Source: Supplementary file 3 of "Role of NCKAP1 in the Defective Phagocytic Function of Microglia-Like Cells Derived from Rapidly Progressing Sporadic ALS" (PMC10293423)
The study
The authors turn blood monocytes from ALS patients into induced microglia-like cells (iMGs) with GM-CSF and IL-34 over about 21 days. They compare iMGs from patients with slowly progressing disease, ALS(S), and rapidly progressing disease, ALS(R), including how the cells handle latex beads.

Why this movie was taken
It shows the ALS(S) condition, with no NCKAP1 knockdown or overexpression; companion movies show ALS(R) cells and cells with altered NCKAP1. Latex beads (given as 1.1 µm in the methods) were added before imaging and appear in the transmitted-light (DIC) image as round objects with bright centres and dark rims. Red is F-actin, labelled live with SiR-actin; blue is the nucleus (DAPI according to the figure legend). Single panel, DeltaVision microscope, one frame every 1 min 30 s; the printed clock runs from about 0 to 4 h. Scale bar 25 µm.

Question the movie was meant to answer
How do ALS(S) iMGs behave towards latex beads over several hours, and what happens to cell shape and F-actin meanwhile?

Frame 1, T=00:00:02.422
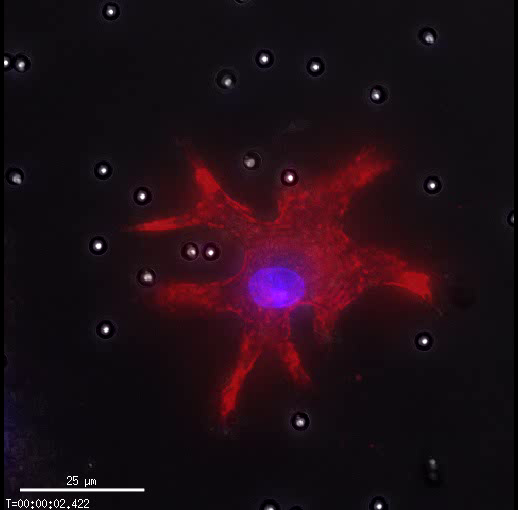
A single microglia-like cell, derived from the blood monocytes of a patient with slowly progressing ALS, sits spread among latex beads before any clear uptake. Phagocytes like this normally catch particles with actin-driven protrusions. Receptors grip the particle, Arp2/3 builds branched actin that pushes membrane around it as a cup, and the closed phagosome is drawn inward. NCKAP1 belongs to the WAVE complex, which switches on Arp2/3 downstream of Rac, so the study's interest in it points to this protrusive machinery. Here NCKAP1 is unaltered, and the beads test how well the cell can reach, capture and internalise targets.

The cell is stellate, spanning about 60 µm, with roughly seven processes around a flat body and an intact oval nucleus set off-centre. SiR-actin is strong along several processes and at their ends, where the cell probably adheres or protrudes, while thin bundles follow the concave edges between them, as expected of contractile arcs under tension. One bead lies at the cell margin near the base of a process, and two sit in a bay between neighbouring processes. None has an evident actin cup or lies clearly inside, although a single plane cannot separate touching from overlying. The beads look nearer 3–4 µm than 1.1 µm, though their optical rims exaggerate size.

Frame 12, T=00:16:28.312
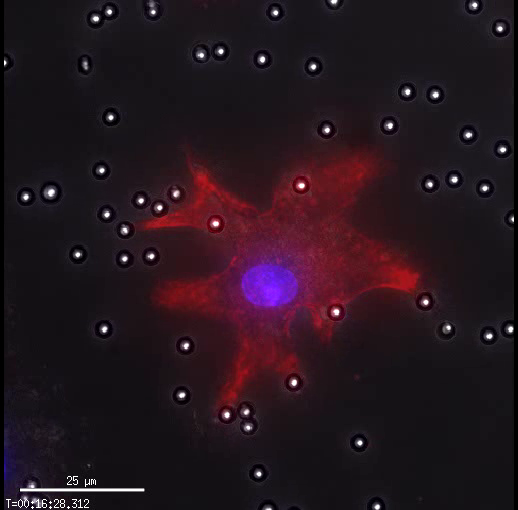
The cell now has targets in reach and is beginning to bring them in. Beads have settled around it, probably by sedimentation, so their growing number is not the cell's doing. Several beads that met the margin, however, then moved steadily inward over the 16 minutes while distant ones barely shifted. The bead by the upper process now lies within the cell outline, one in the bay has reached the base of the forked process, and another has travelled about 5 µm to the short process on the opposite side. This slow, convergent motion fits receptor-held beads pulled by actomyosin or retrograde flow, rather than diffusion. SiR-actin signal surrounds these beads, but overlying cell could look the same, so internalisation is unproven.

Meanwhile the cell remodels: the upper process broadens, the right-hand process and one lower process shorten slightly, and the lower pair becomes webbed at its base. Actin signal fades over the body, possibly through bleaching or focus, yet persists at process ends.

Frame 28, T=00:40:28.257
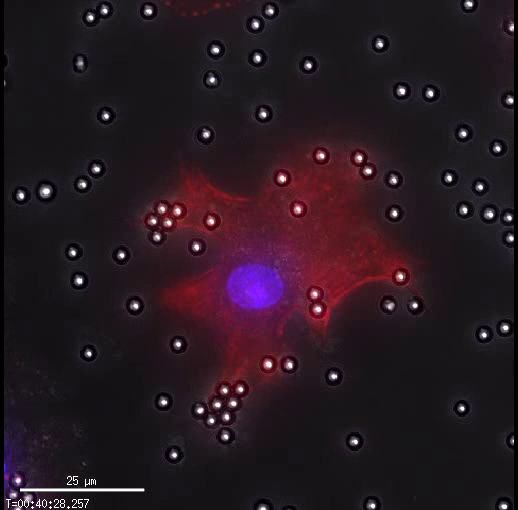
The cell is now collecting beads along several processes at once, but transport is uneven. Beads on the upper lobe, right process, short process and lower process each moved about 5–6 µm inward, whereas the bead at the base of the forked process stalled, so the pull is largely local. The cell body shifts too: relative to loose beads, the nucleus moved about 2 µm away from the right process, so part of the right-hand beads' travel may be whole-body movement. Two beads beyond the visible actin edge of the upper lobe were also drawn in, one by about 8 µm, suggesting capture by membrane or filopodia too thin to see here. Compact groups formed at the forked and lower tips by about 28 min; processes probably gather them, though beads may also stick together.

The cell is becoming less stellate: the upper lobe widens and fills its bay with the right process, probably by Arp2/3-driven spreading, while the right and lower processes shorten. The visible actin outline does not grow overall, so this is redistribution more than net spreading. SiR-actin dims at tips, partly perhaps from bleaching, but the arc beside the short process sharpens, suggesting tension. No actin cup proves engulfment, and a bead briefly over the body soon disappeared, so overlap alone is not capture.

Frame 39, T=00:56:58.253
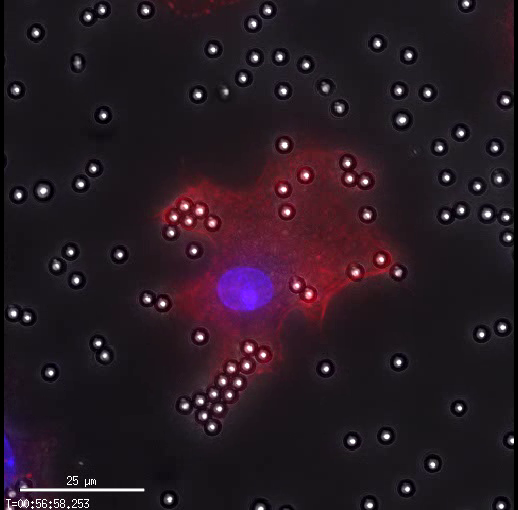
The cell is now moving its bead groups inward from several edges at once and becoming more compact, its actin outline shrinking by roughly a tenth. The forked-process group kept its arrangement while advancing about 5 µm, further than the tip itself drew back, so shortening alone cannot explain the motion. It has caught up with the stalled bead. The lower group advanced similarly, joined the pair ahead and gained beads at its far end, forming a double file along the process. About 0.3 µm/min falls within the range of lamellar actin flow in other cells, 0.05–2.5 µm/min (PMC2535565). The nucleus moved another 1.7 µm away from the right process, so the cell body is shifting as well.

Outlying beads converge too; one above the upper lobe came about 7 µm to its edge, again implying unseen thin protrusions. The right process shortened, with a fine actin spike briefly beyond its tip, probably a filopodium or retraction fibre. Short actin bars flickered nearby, perhaps ruffles or contractile bundles. SiR-actin over the whole cell dipped by about 13% near 54 min and was already recovering, which bleaching cannot explain; its cause is unclear. The fork's upper point was lost and its bay flattened. Without distinct actin cups, internalisation remains unproven.

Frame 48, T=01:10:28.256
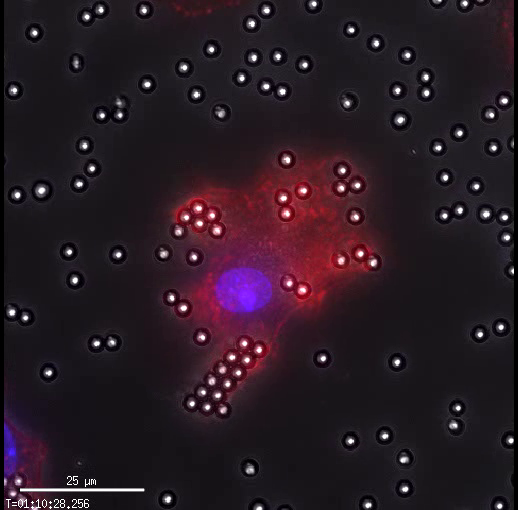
The cell is now contracting at its edges, and its beads are compacting against a more static centre. The right process drew back about 5 µm, bringing its three beads closer together, while the upper-lobe margin also retreated. The pair outside the left margin moved in 4–5 µm, but the beads nearest the nucleus moved only 1–2 µm. The lower file tightened the same way: its far end advanced about 4 µm and its front about 1 µm. Inward flow probably slows near the thicker cell body, so cargo piles up there.

Actin is reorganising too. The pointed spur and sharp arc beside the short process were lost late in the interval, consistent with adhesion release and bundle disassembly, while short SiR-actin patches multiplied across the upper lobe, perhaps as dorsal ruffles or broken bundles. The blurred edges may reflect thickening or focus shift. Several beads touched the forked, left and short-process margins, then vanished, so contact alone does not secure capture. No closed cup is evident.

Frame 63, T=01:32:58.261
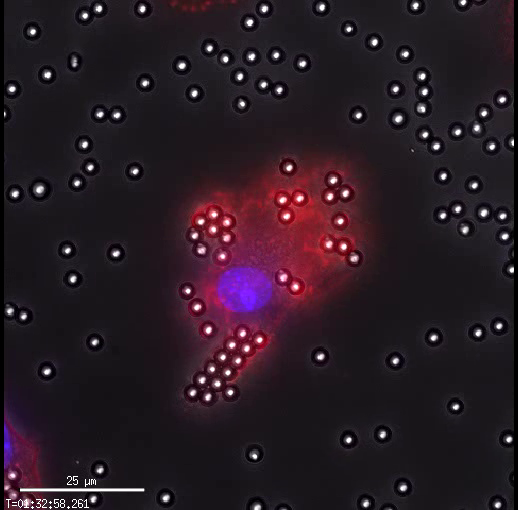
The cell is still contracting around a nearly fixed nucleus, and its bead groups now move mostly as units. The forked-process cluster came in 3–4 µm with its packing unchanged and closed on the bead ahead, which now sits against it. The right-hand beads, left pair and outer trio of the upper lobe moved about 3–4 µm, but the lobe's inner trio barely shifted. The lower double file advanced about 2 µm along its whole length, unlike its earlier end-on tightening, so the beads ahead were not yet blocking it. Motion was steady but only about 0.15 µm/min, half the earlier rate for the forked group; flow or traction may be weakening as the cell compacts.

Net capture has also slowed: the lower file still holds 13 beads, and beads contacting its tip and the upper lobe soon disappeared. One new bead lies above the nucleus, too recent to count as held. SiR-actin forms coarser patches near the right-hand beads, perhaps condensed contractile bundles, but no clear cup appears.

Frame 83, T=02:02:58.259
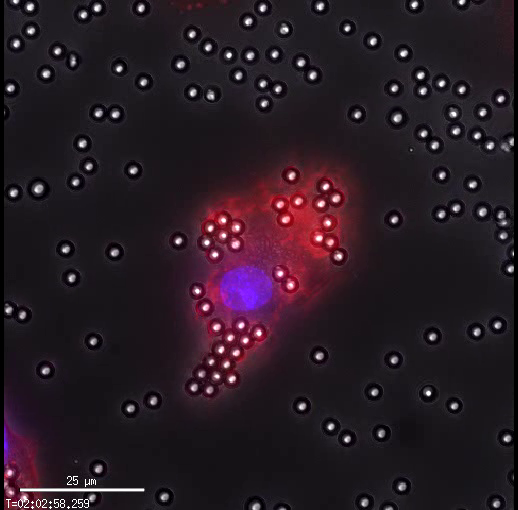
The cell is still drawing in around its fixed nucleus, but more slowly, and its cargo moves as before: furthest at the periphery, least near the nucleus. The forked-process cluster, right-hand beads and outer trio advanced about 2–3 µm, against roughly 1 µm for the inner trio and nuclear pair. At about 0.1 µm/min, actomyosin flow is probably approaching a balance with adhesion and crowding. Two bead streams now meet: the lower file, still 13 beads, moved 1–2 µm and was joined at its front by the bead beside the left pair.

Net recruitment remains low. The new bead above the nucleus was gone within minutes, so it was never firmly held. Another settled outside the forked process and, after a delay, moved in by nearly 2 µm, while a new bead further off to the right stayed put, hinting at capture by unseen thin protrusions.

SiR-actin is concentrating near the right-hand beads as that margin retracts, consistent with condensing contractile bundles. No cups appear, so uptake remains unproven.

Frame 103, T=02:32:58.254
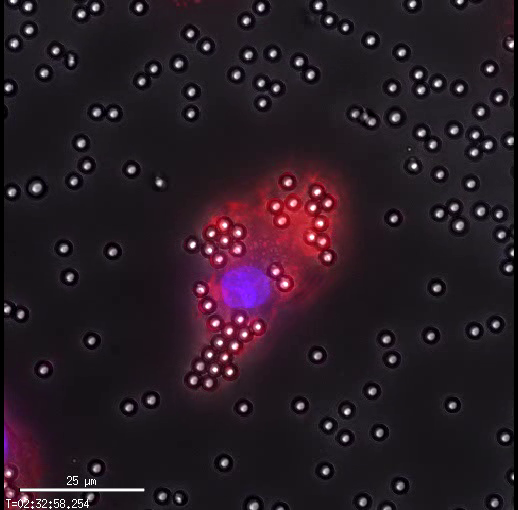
The cell is still drawing its cargo inward, but the flow has slowed again. The forked-process cluster, outer upper-lobe beads and right-hand beads advanced only about 1.2–2 µm in 30 minutes, and the inner trio and nuclear pair under 1 µm. The lower file moved about 1.3 µm as a unit and kept its 13 beads, plus the one at its front. The nucleus stayed in place but its outline shrank by about 8–10%, as expected if the retracting cell is rounding up and thickening around it. Adhesion and crowding near the cell body probably now nearly match the contractile pull.

One capture is now better supported. The bead that settled outside the forked process moved steadily inward by about 3 µm, faster than the cluster, narrowing the gap to well under one bead diameter without quite touching, while the isolated bead off to the right stayed put. Thin membrane beyond the visible actin edge probably carried it. Beads arriving just beyond the lower tip stayed only a frame or two and were not held, so recruitment stays low.

SiR-actin remains concentrated around the right-hand beads, with a brighter patch persisting above the forked cluster, probably contractile or ruffling cortex. No closed cup is resolved, so the beads are gathered but not demonstrably engulfed.

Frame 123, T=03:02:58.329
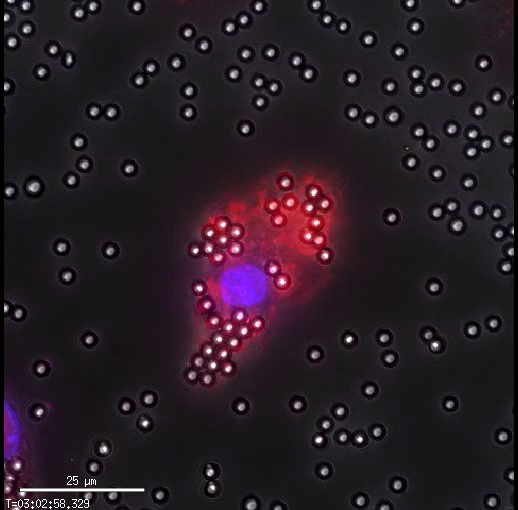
The cell has almost stopped hauling its cargo. Relative to loose beads on the substrate, the lower file crept only about 0.5–0.7 µm toward the nucleus as a unit, while the forked-process cluster, upper-lobe beads and nuclear pair shifted by roughly 0.5 µm or less. The outline and nucleus also held nearly steady, so contraction, adhesion and crowding are probably close to balance.

The exception is the latest bead to reach the forked cluster. It moved about 1.6 µm, made contact near 2 h 52 min and tucked in against its neighbour, so local traction persists at that margin and its capture looks more secure. Another bead touching it vanished within minutes, and the lower file gained none, so capture is rare even though new beads keep settling nearby.

SiR-actin forms coarser patches over the upper lobe and above the cluster, perhaps ruffles or condensed cortex, so actin is still reorganising. No closed cup is resolved. The neighbouring cell's nucleus advanced a little over 2 µm into view, so this stillness is not shared by all cells here.

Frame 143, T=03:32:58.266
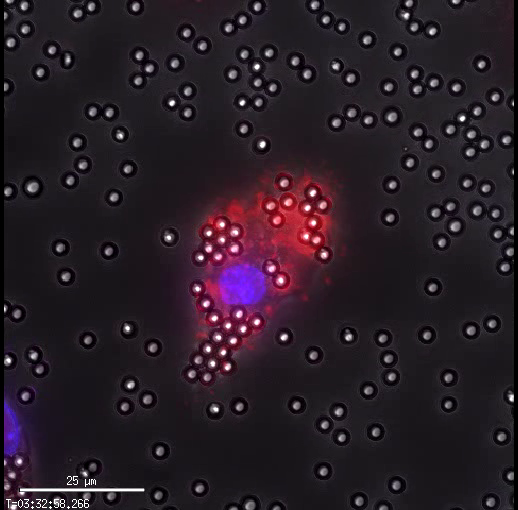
The cell has all but finished pulling its load. Relative to loose beads, the lower file crept about 0.4 µm toward the stationary nucleus and the other groups moved less. The last bead at the forked cluster again stands out: over the first 15–20 minutes it slid almost 2 µm along its neighbour toward the nucleus, then stopped. Its centre ended only about 2.4 µm from that neighbour's, closer than the 3 µm spacing of packed beads, so it probably wedged partly above or below it. Traction therefore still acts locally on a held bead, and resistance from its neighbours may be what stopped it.

No group gained a bead. Beads near the forked cluster and lower file came and went, and the newest arrivals around the cell are too recent to count as held.

SiR-actin has become more granular and about 13% dimmer. Small spots appeared along the lower right flank after about 10 minutes and stayed put, while the smooth signal there receded. They are probably adhesion or retraction remnants left by withdrawing membrane, although a small focus change could also sharpen them. No cup is resolved. The neighbour's nucleus has stopped advancing as well, and its SiR-actin faded by about 30%, so actin signal is being lost in both cells.

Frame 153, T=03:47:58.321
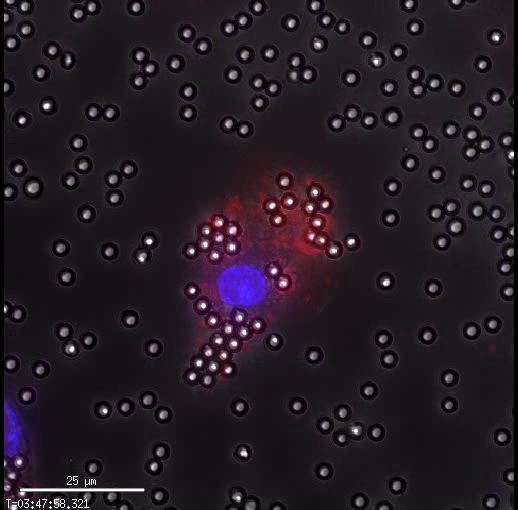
The cell loses SiR-actin signal abruptly, and its held beads slip outward as it does. The signal fell by about a fifth within 3 minutes near 3 h 38 and by 40% over the interval, while the neighbouring cell showed no matching step. Loose beads barely moved, yet the forked cluster, left pair, nuclear pair and lower file all shifted about 0.5–1 µm, mostly away from the nucleus, and the right-hand beads up to 2 µm. The last bead in the forked cluster moved furthest, sliding nearly 4 µm outward while dimming in the image, so it probably changed height too, then came partway back. It was therefore held but not locked in place.

The nuclear outline also widened by up to about 10% before partly narrowing again, so falling actomyosin tension with some flattening of the cell would explain the sequence. Actin breakdown from light or dye stress is an equally serious possibility, because the loss is so sudden. A passing focus change may exaggerate the dimming, but it cannot move held beads outward in several directions relative to loose ones.

No group securely gained a bead; the newest contacts are too recent to judge. No cup is resolved.

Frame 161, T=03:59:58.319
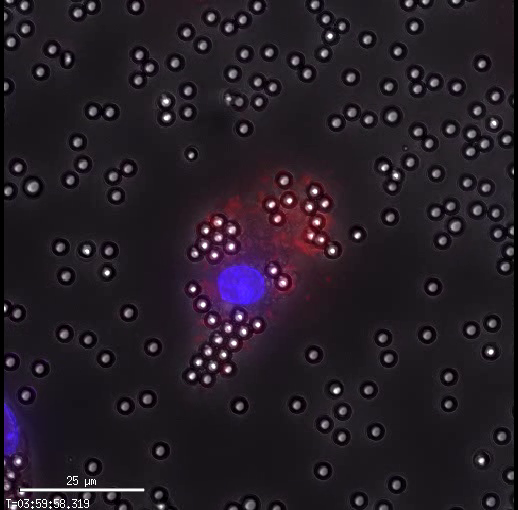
The cell's outward slippage has stopped, and its bead load is almost stationary again. Relative to loose beads, the forked cluster, nuclear pair and lower file stayed within a few tenths of a micrometre, and the nucleus did not move. The wandering bead of the forked cluster came back nearly 1 µm within about 5 minutes, then stayed against its neighbour, so some local pull or elastic recoil remains. The main groups did not return to their earlier, more inward positions, so there is no sign that the cell has recovered its full tension. The load has slackened without being released.

The newest contacts beside the right-hand beads and lower file were lost within minutes. Beads far from the cell also came and went, so loose Brownian beads are enough to explain such losses.

SiR-actin is patchy and still declining: it fell a further 14% or so, about as fast as in the neighbouring cell, but without another sudden step. A few faint spots on the right flank persist. The bead images are sharp again, so focus alone does not account for the lasting dimness. After four hours this cell has gathered and held many beads beside its nucleus, but without a resolved cup, engulfment remains unproven.

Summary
This microglia-like cell catches beads at its edges and probably carries them inward on retrograde actin flow and actomyosin contraction coupled to surface receptors. At T=0 the cell is stellate, about 65 µm across, and nearly bead-free. By 16 min, beads touching its margin move inward while distant ones barely shift. By 57 min about 36 beads are gathered along several processes, some apparently drawn in by membrane too thin to see, and the nucleus has itself shifted by nearly 5 µm.

The cell then contracts around a nearly fixed nucleus, losing its processes and compacting its cargo; its actin outline roughly halves by 3 h 30 and the nuclear outline shrinks by about a fifth. Transport slows from about 0.3 µm/min to 0.15 by 1 h 33 and 0.1 by 2 h, and almost stops by 3 h, probably as traction meets adhesion and crowding. SiR-actin changes from strong processes and edge arcs to coarse patches. It then drops by 40% between 3 h 33 and 3 h 48, partly in an abrupt step, as held beads slip 0.5–2 µm outward. By 4 h the slipping has stopped, with about 37 beads held.

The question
Partly answered. This ALS(S) cell captures beads efficiently in the first hour, draws them toward its nucleus and keeps them for hours, while it changes from stellate to compact and its actin-rich processes give way to patches. The frames at 0, 57 min, 2 h 03, 3 h 03 and 4 h show this.

Engulfment is not demonstrated: no actin cup is resolved, and a single plane cannot tell internal beads from attached ones. One cell without a bead-free control also cannot show that beads caused the contraction. SiR-actin stabilises filaments and can slow cell movement (PMC12684325), and cells in the companion movies lose most of their actin and nuclear signal within the four hours, so light or dye stress is a real concern. Nor can one cell reveal what is particular to ALS(S) or NCKAP1.

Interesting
1. Capture nearly stops after the first hour (about 36 beads at 57 min, 37 at 4 h), although loose beads become more numerous. Lost processes, used-up receptors or a full surface could explain it. The plateau is clear, its cause is not. Adding a second bead colour late, with receptor staining, would test this.

2. Bead groups keep their packing while moving, notably the lower double file from about 1 h 15. This suggests surface transport on a shared actin flow more than separate phagosomes, though beads may simply stick together. Moderate confidence. In fibroblasts, surface-bound beads are carried mainly by actin turnover, with little help from myosin (PMC5299216). Inside-outside bead staining, confocal z-stacks, and blebbistatin against latrunculin would distinguish these. Packed beads sit 3.0–3.1 µm apart, so the stated 1.1 µm size needs checking too.

3. The late outward slip began together with the drop in SiR-actin. The neighbour showed no such step, and the dimness outlasted a passing focus change, so neither bleaching nor focus alone explains it. Actin loss with falling tension fits, whether as relaxation or early damage; moderate confidence in the link, low in its cause, as this happened once. Traction-force imaging with a viability dye and lower light would test it.

